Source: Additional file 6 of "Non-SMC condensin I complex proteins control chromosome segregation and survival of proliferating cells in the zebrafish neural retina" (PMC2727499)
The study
The authors work on a zebrafish mutation in the gene for CAP-G, one of the non-SMC subunits of the condensin I complex, a protein complex that acts on chromosomes. They use mutants, morpholino knock-downs and live confocal imaging of embryos to ask what these subunits do in dividing cells and in the developing retina.

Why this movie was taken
It is the wild-type reference for where the protein is found in living cells. A gastrula-stage wild-type embryo expresses CAP-G fused to the red fluorescent protein mCherry, shown here in grayscale, so brighter means more fusion protein. For such localization experiments the authors injected mRNA. It is a single-panel confocal time-lapse covering 25 min in 50 frames, so about 30 s apart (the methods give 30 or 60 s per frame). No separate DNA marker is evident in this grayscale movie. No clock or scale bar is visible in the frames checked, and the scale is not stated.

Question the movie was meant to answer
Where in the cell is CAP-G, and does its distribution change over time as cells divide?

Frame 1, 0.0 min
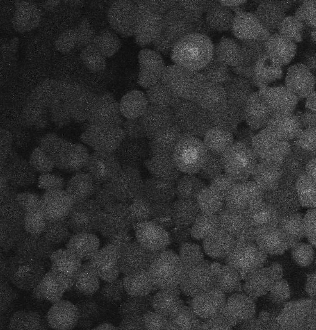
This is a sheet of loosely packed, rounded cells in a zebrafish gastrula, which are still dividing but no longer in lockstep, so neighbours can sit at different cell-cycle stages. They carry CAP-G-mCherry, probably translated from injected mRNA. CAP-G is a regulatory subunit of condensin I, which also contains the SMC2-SMC4 ATPase pair, CAP-H and CAP-D2, and which loops and compacts DNA so that sister chromatids can be pulled apart cleanly. In other vertebrate cells condensin I stays mostly cytoplasmic in interphase and reaches chromosomes only once the nuclear envelope breaks down. The movie asks whether CAP-G moves this way in living embryonic cells.

At the start, most cells hold CAP-G diffusely through the cell body, as expected of a soluble pool, with no clear nuclear boundary resolved. A few cells differ: two large round ones, and more weakly some neighbours, concentrate it in a central patch within a dimmer cytoplasm. Their rounding and the patch suggest mitotic chromosomes loaded with condensin, but with no DNA marker, nuclear accumulation remains possible; later division would decide. One cell has a small dark hole, perhaps an excluded organelle or vacuole. Brightness differences between cells probably reflect uneven mRNA inheritance and depth.

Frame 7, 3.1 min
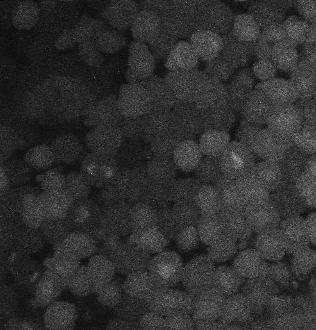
CAP-G rides the chromosomes through division here, which settles the earlier doubt: in the dividing cells, the central patches are mitotic chromosomes. The upper large round cell elongates, pinches by about 1 min, and at 1.5 min is two daughters, each holding a CAP-G patch. By 3.1 min those patches have largely faded into diffuse signal, probably as condensin leaves decondensing chromatin and returns to the soluble pool, though focus may contribute.

Two dim cells show the step more directly. Near the lower left edge, a short bar, a metaphase plate seen edge-on, broadens at 2.0 min and is two sets well apart by 2.6 min. In the dim cell at left, a narrow bar thickens at 2.6 min and has split into two by 3.1 min. This fits anaphase with condensin still bound, where it would keep sister chromatids compact as the spindle pulls them apart.

Meanwhile a cell right of centre sharpens its patch into a bar, suggesting plate alignment, and a lower-centre cell gathers CAP-G centrally. The central round cell loses its patch after 2 min while its cross-section shrinks by about a quarter, as expected if it divides out of the plane.

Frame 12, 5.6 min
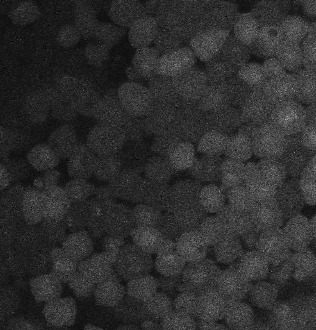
CAP-G stays on separating chromosomes through anaphase and is lost soon afterwards, and the dim cells show this best because little soluble signal hides it. In the left cell the two sister sets move apart quickly by 3.6 min, only slightly farther by 4.1 min, then fade at 4.6 min and are almost gone by 5.1 min. The fast stage is probably spindle-driven separation. The fading fits condensin release as chromatin decondenses in telophase, though drift out of focus could contribute.

A second dim cell just below repeats the sequence: its plate-like bar opens into two halves at 4.6 min, which are well apart by 5.1 min and weaker by 5.6 min. The cell right of centre also divides: its bar broadens at 3.6 min, a bright set with a fainter partner lies at opposite sides at 4.1 min, and two cells follow, the lower with a weak patch. The lower-centre cell's patch gives way to two faint smudges at 4.6 min, and a smaller cell with a faint band remains by 5.6 min, so it probably divided along a tilted axis.

Meanwhile, a round cell at upper right concentrates CAP-G centrally from about 4.6 min, probably as it enters mitosis. Neighbours are clearly out of step.

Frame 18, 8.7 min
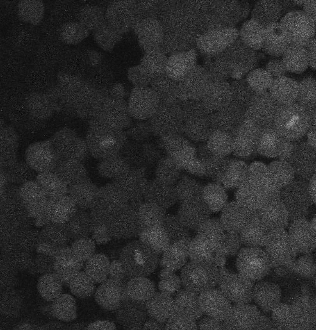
CAP-G is now mainly gathering onto chromosomes, as several cells enter mitosis. The upper-right cell bears out the earlier reading: its central patch becomes a narrow oblique bar by 6.1 min and keeps that shape through 8.7 min, as expected of a metaphase plate seen edge-on. The hold of at least 2.5 min probably reflects waiting for all chromosomes to attach to the spindle.

Two dim cells go from nearly uniform signal to a faint patch, the lower-centre one at about 6.1 min and the one left of centre at 7.1 min, and hold a compact bar by 8.7 min. The rounded lower-right cell switches faster: nearly uniform at 7.7 min, it has a bright patch at 8.2 min, with no change of outline. Such rapid gathering fits recruitment from the existing soluble pool better than new synthesis; in other vertebrates, nuclear envelope breakdown and CDK1 phosphorylation allow this loading (PMC9797191). The patch is broader by 8.7 min, perhaps chromosomes still aligning or tilting. Its dim-bodied neighbour toward the middle holds a broad central patch throughout, probably another mitotic figure.

None of these new figures has separated yet, and most neighbours stay diffuse. In the second dim cell of the earlier pair, the last signal on the sister sets fades to the diffuse level by about 7.1 min.

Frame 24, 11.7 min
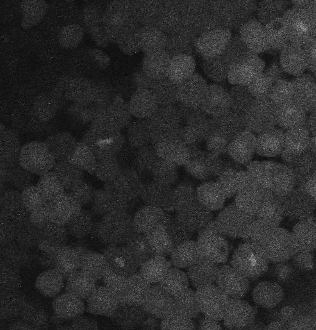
CAP-G stays with the sister chromatids as two of the waiting plates enter anaphase. The upper-right plate holds until 9.2 min, about 3 min in all, and at 9.7 min is two unequal sets. By 10.2–10.7 min they lie well apart, the lower one sharper, and by 11.7 min two neighbouring cells keep only faint traces. The lower-centre dim cell splits its bar at 10.7 min, and its sets are well apart by 11.2 min. The pair is still visible at 11.7 min, one set weaker, perhaps from defocus or early condensin release.

Not every plate has been released: the left dim cell keeps a narrow bar throughout. It also loaded CAP-G last of these three, so the order of anaphase so far follows the order of mitotic entry, each about 5 min after loading, and needs no cell-specific delay. The lower-right cell, loaded later still, narrows its broad patch into a bar by 11.2–11.7 min, supporting the earlier idea that its chromosomes were still aligning or tilting. Its dim-bodied neighbour's patch shrinks to a spot at 10.7 min and is lost by 11.7 min without resolved sister sets.

A cell near the upper-right edge, uniform at 9.7 min, has a bright patch at 10.2 min, probably another mitotic entry.

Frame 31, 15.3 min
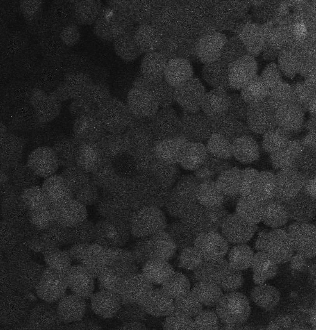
The remaining plates now release their sister chromatids, and CAP-G again stays on them into early daughter cells. The left dim cell's bar thickens at 12.2 min, about 5 min after loading, and is two unequal sets by 12.8 min, well apart by 13.3 min. These fade to almost nothing by 14.8 min, probably through condensin release, though focus may contribute.

The lower-right cell tightens its chromosomes into a thin, sharp plate by 12.8 min, confirming alignment, shows two unequal sets at 13.8 min, and by 14.8 min has become two rounded daughters. Each keeps a CAP-G patch, already weaker in one at 15.3 min, so here the cell body seems to divide before CAP-G has fully dispersed.

A compact, very bright, off-centre CAP-G mass appears near the middle of the field at 13.8–14.3 min, in a cell coming into view, and by 14.8 min that cell is diffuse. It may be a daughter of a division along the viewing axis, but its parent is not seen.

The cell near the upper-right edge holds a clear bar at 13.8–14.8 min; its broader shape at 15.3 min could mean anaphase onset or tilt. A dim cell at upper left shows a small bar from 12.2 min, which shortens at 14.8 min and is a displaced spot at 15.3 min. A large round lower cell gains a broad central patch at 14.8 min within an unchanged outline, probably entering mitosis.

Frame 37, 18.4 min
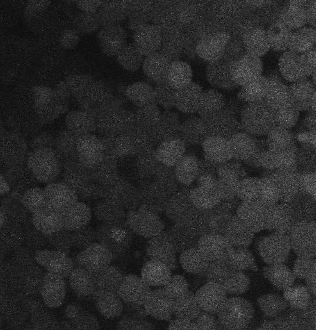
Two more cells complete anaphase with CAP-G on their sister chromatids. The cell near the upper-right edge, broad at 15.3 min, has a bright and a fainter set apart at 15.8 min and farther apart at 16.3 min. The bright set is lost by 16.8 min, whereas the other keeps a patch until about 18.4 min, by which time a cleft separates two cells. The sisters thus lose their signal at different times, perhaps because one leaves the plane. At upper left, one set moves outward until 16.3 min while its partner becomes clear in a rounded cell below at 16.3–16.8 min, so that bar was a plate that divided.

A dim cell below and left of centre turns a faint patch into a compact, narrow figure by 16.3–17.9 min. It becomes abruptly broader at 18.4 min, which could be tilt or anaphase onset; no separate sets are resolved. The large round lower cell keeps its chromosomes loaded for over 3 min, and its broad patch narrows by 17.3–18.4 min. This supports mitotic entry and chromosome alignment, without separation so far.

In the lower-right daughters, one becomes nearly uniform by about 16 min and the other keeps only a weak spot, as expected if condensin returns to the soluble pool, though they also shift among neighbours, probably through gastrulation movements.

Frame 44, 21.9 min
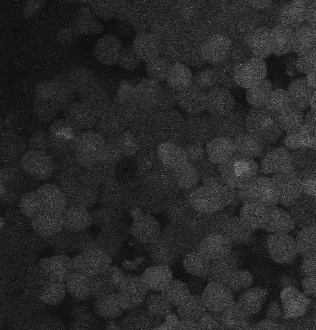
The large round lower cell now divides, with CAP-G on its chromosomes throughout. Its patch tightens into a short, thin bar at 18.9–19.4 min, as expected of a plate seen edge-on. The bar spreads at 19.9 min, and at 20.4 min two sets lie at opposite ends of the elongating cell. By 20.9–21.4 min there are two separate cells, the upper still holding a patch that weakens by 21.9 min. About 5 min passed between the first patch and this split.

Two more cells load CAP-G onto chromosomes. A cell right of centre is nearly uniform at 20.4 min, yet by 20.9 min it holds a bright central patch that is compact by 21.4–21.9 min. Gathering this fast again favours recruitment of existing protein, probably once nuclear envelope breakdown lets condensin I reach the DNA. Its surrounding cytoplasm does not dim, however, and the whole cell had been brightening as it came into view, so movement into the plane may add to the effect. A dim cell at left gains its patch by 20.4–20.9 min and shows a short, bar-like figure by 21.4 min, perhaps a plate forming. Neither has separated sister sets.

The dim cell below and left of centre loses its broadened patch by 18.9 min, faster than the 2 min fading seen elsewhere, so the chromosomes more likely left the plane, perhaps in a tilted anaphase. Most other cells stay diffuse.

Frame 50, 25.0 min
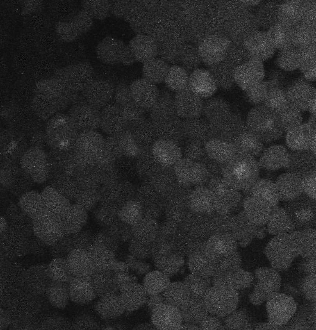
CAP-G goes through one more complete passage from plate to anaphase, in the dim cell at left. Its short bar holds through 24.0 min, confirming the suspected metaphase plate, then is replaced within about 30 s by two sets lying side by side at 24.5 min. By 25.0 min these are clearly farther apart within the same cell body, the lower one sharper. From bar to split took about 3 min, similar to earlier cells, and condensin again stays on the sister chromatids as they part, probably keeping them compact and resolved.

The cell right of centre keeps its chromosomes loaded for about 4 min without separating them, which is still within the 4–5.5 min that other cells took from loading to anaphase. Its patch becomes more irregular and smaller from 24.0 min, perhaps through chromosome rearrangement, tilt or focus. A cell toward the right edge sharpens a faint central patch into a small bar-like figure at 23.5–24.5 min, and a small bar appears at the far left edge from 24.0 min; both may be further plates. A rounded upper-centre cell brightens centrally by 24.5–25.0 min, but its whole body has been growing and brightening since about 22 min, so it is moving into the plane and mitotic entry remains unproven.

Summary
CAP-G, a regulatory subunit of condensin I, cycles between a diffuse pool and mitotic chromosomes in these embryonic cells. Neighbours divide out of step, so several stages appear together. Most cells stay diffuse throughout. As a cell enters mitosis, CAP-G gathers centrally, often within about 30 s (7.7–8.2, 9.7–10.2, 14.3–14.8 and 20.4–20.9 min), then forms a narrow bar, the metaphase plate seen edge-on. The upper-right plate held from 6.1 to 9.2 min, and the left one from about 8.7 to 11.7 min. CAP-G then splits with the sister chromatids, at 2.6, 3.1, 4.6, 10.7, 12.8, about 15.3 and 24.5 min in dim cells and also in brighter ones (4.1, 9.7, 13.8, 15.8 and 20.4 min). In seven cells followed from loading, the split came about 4–5.5 min later. The signal on the sisters usually fades about 2–3 min after splitting. Several divisions left daughters that briefly kept CAP-G patches (1.5, 14.8, 17.9 and 21.4 min). Condensin loops and compacts DNA, so its presence through anaphase probably helps the sisters separate cleanly, before release returns most of it to the soluble pool.

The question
CAP-G is diffuse in most cells, concentrates on chromosomes in mitosis, remains there through metaphase and anaphase, and disperses around division. The movie answers this clearly for mitosis: bars at 8.7 and 11.7 min, paired sets at 3.1, 11.2 and 13.3 min, and plate-to-daughters sequences at 12.8–15.3 and 18.9–21.4 min. It answers only partly for interphase, because no nuclear boundary is resolved and cytoplasmic and nuclear pools cannot be separated; in HeLa cells some condensin I stays inside the daughter nuclei (PMC11716112). Without a DNA marker, chromosome identity rests on shape and behaviour. Some patches vanished without resolved sister sets, probably by leaving the plane, and expression from injected mRNA may enlarge the diffuse pool.

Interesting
First, CAP-G gathers abruptly. At least three cells that stayed in view with a steady outline went from nearly uniform to patched between consecutive frames. This could mean existing condensin floods in at nuclear envelope breakdown. I am moderately sure, although no matching loss from the cytoplasm was detectable in a single plane; faster three-dimensional imaging with histone and nuclear envelope markers, plus photoconversion of the soluble pool, would test it.

Second, neighbours separated their chromosomes at different times but after a similar interval from loading, in the order in which they loaded. The asynchrony may therefore come mostly from when each cell enters mitosis, with a fairly constant passage to anaphase. Whether the spindle checkpoint sets that interval is a guess; zebrafish embryos do arrest with spindle poisons after the mid-blastula transition (PMC4351100), and Mps1 inhibition scored in many cells would test it.

Third, CAP-G persisted in daughters that already looked separate, for example at 1.5, 14.8 and 21.4 min, and dropped toward the diffuse level within the next 1–2 min. Release may therefore lag behind furrowing. The pattern repeats in three pairs, but focus drift remains a concern; three-dimensional imaging with membrane and DNA markers would establish the order, and phosphatase inhibition would test what triggers release.

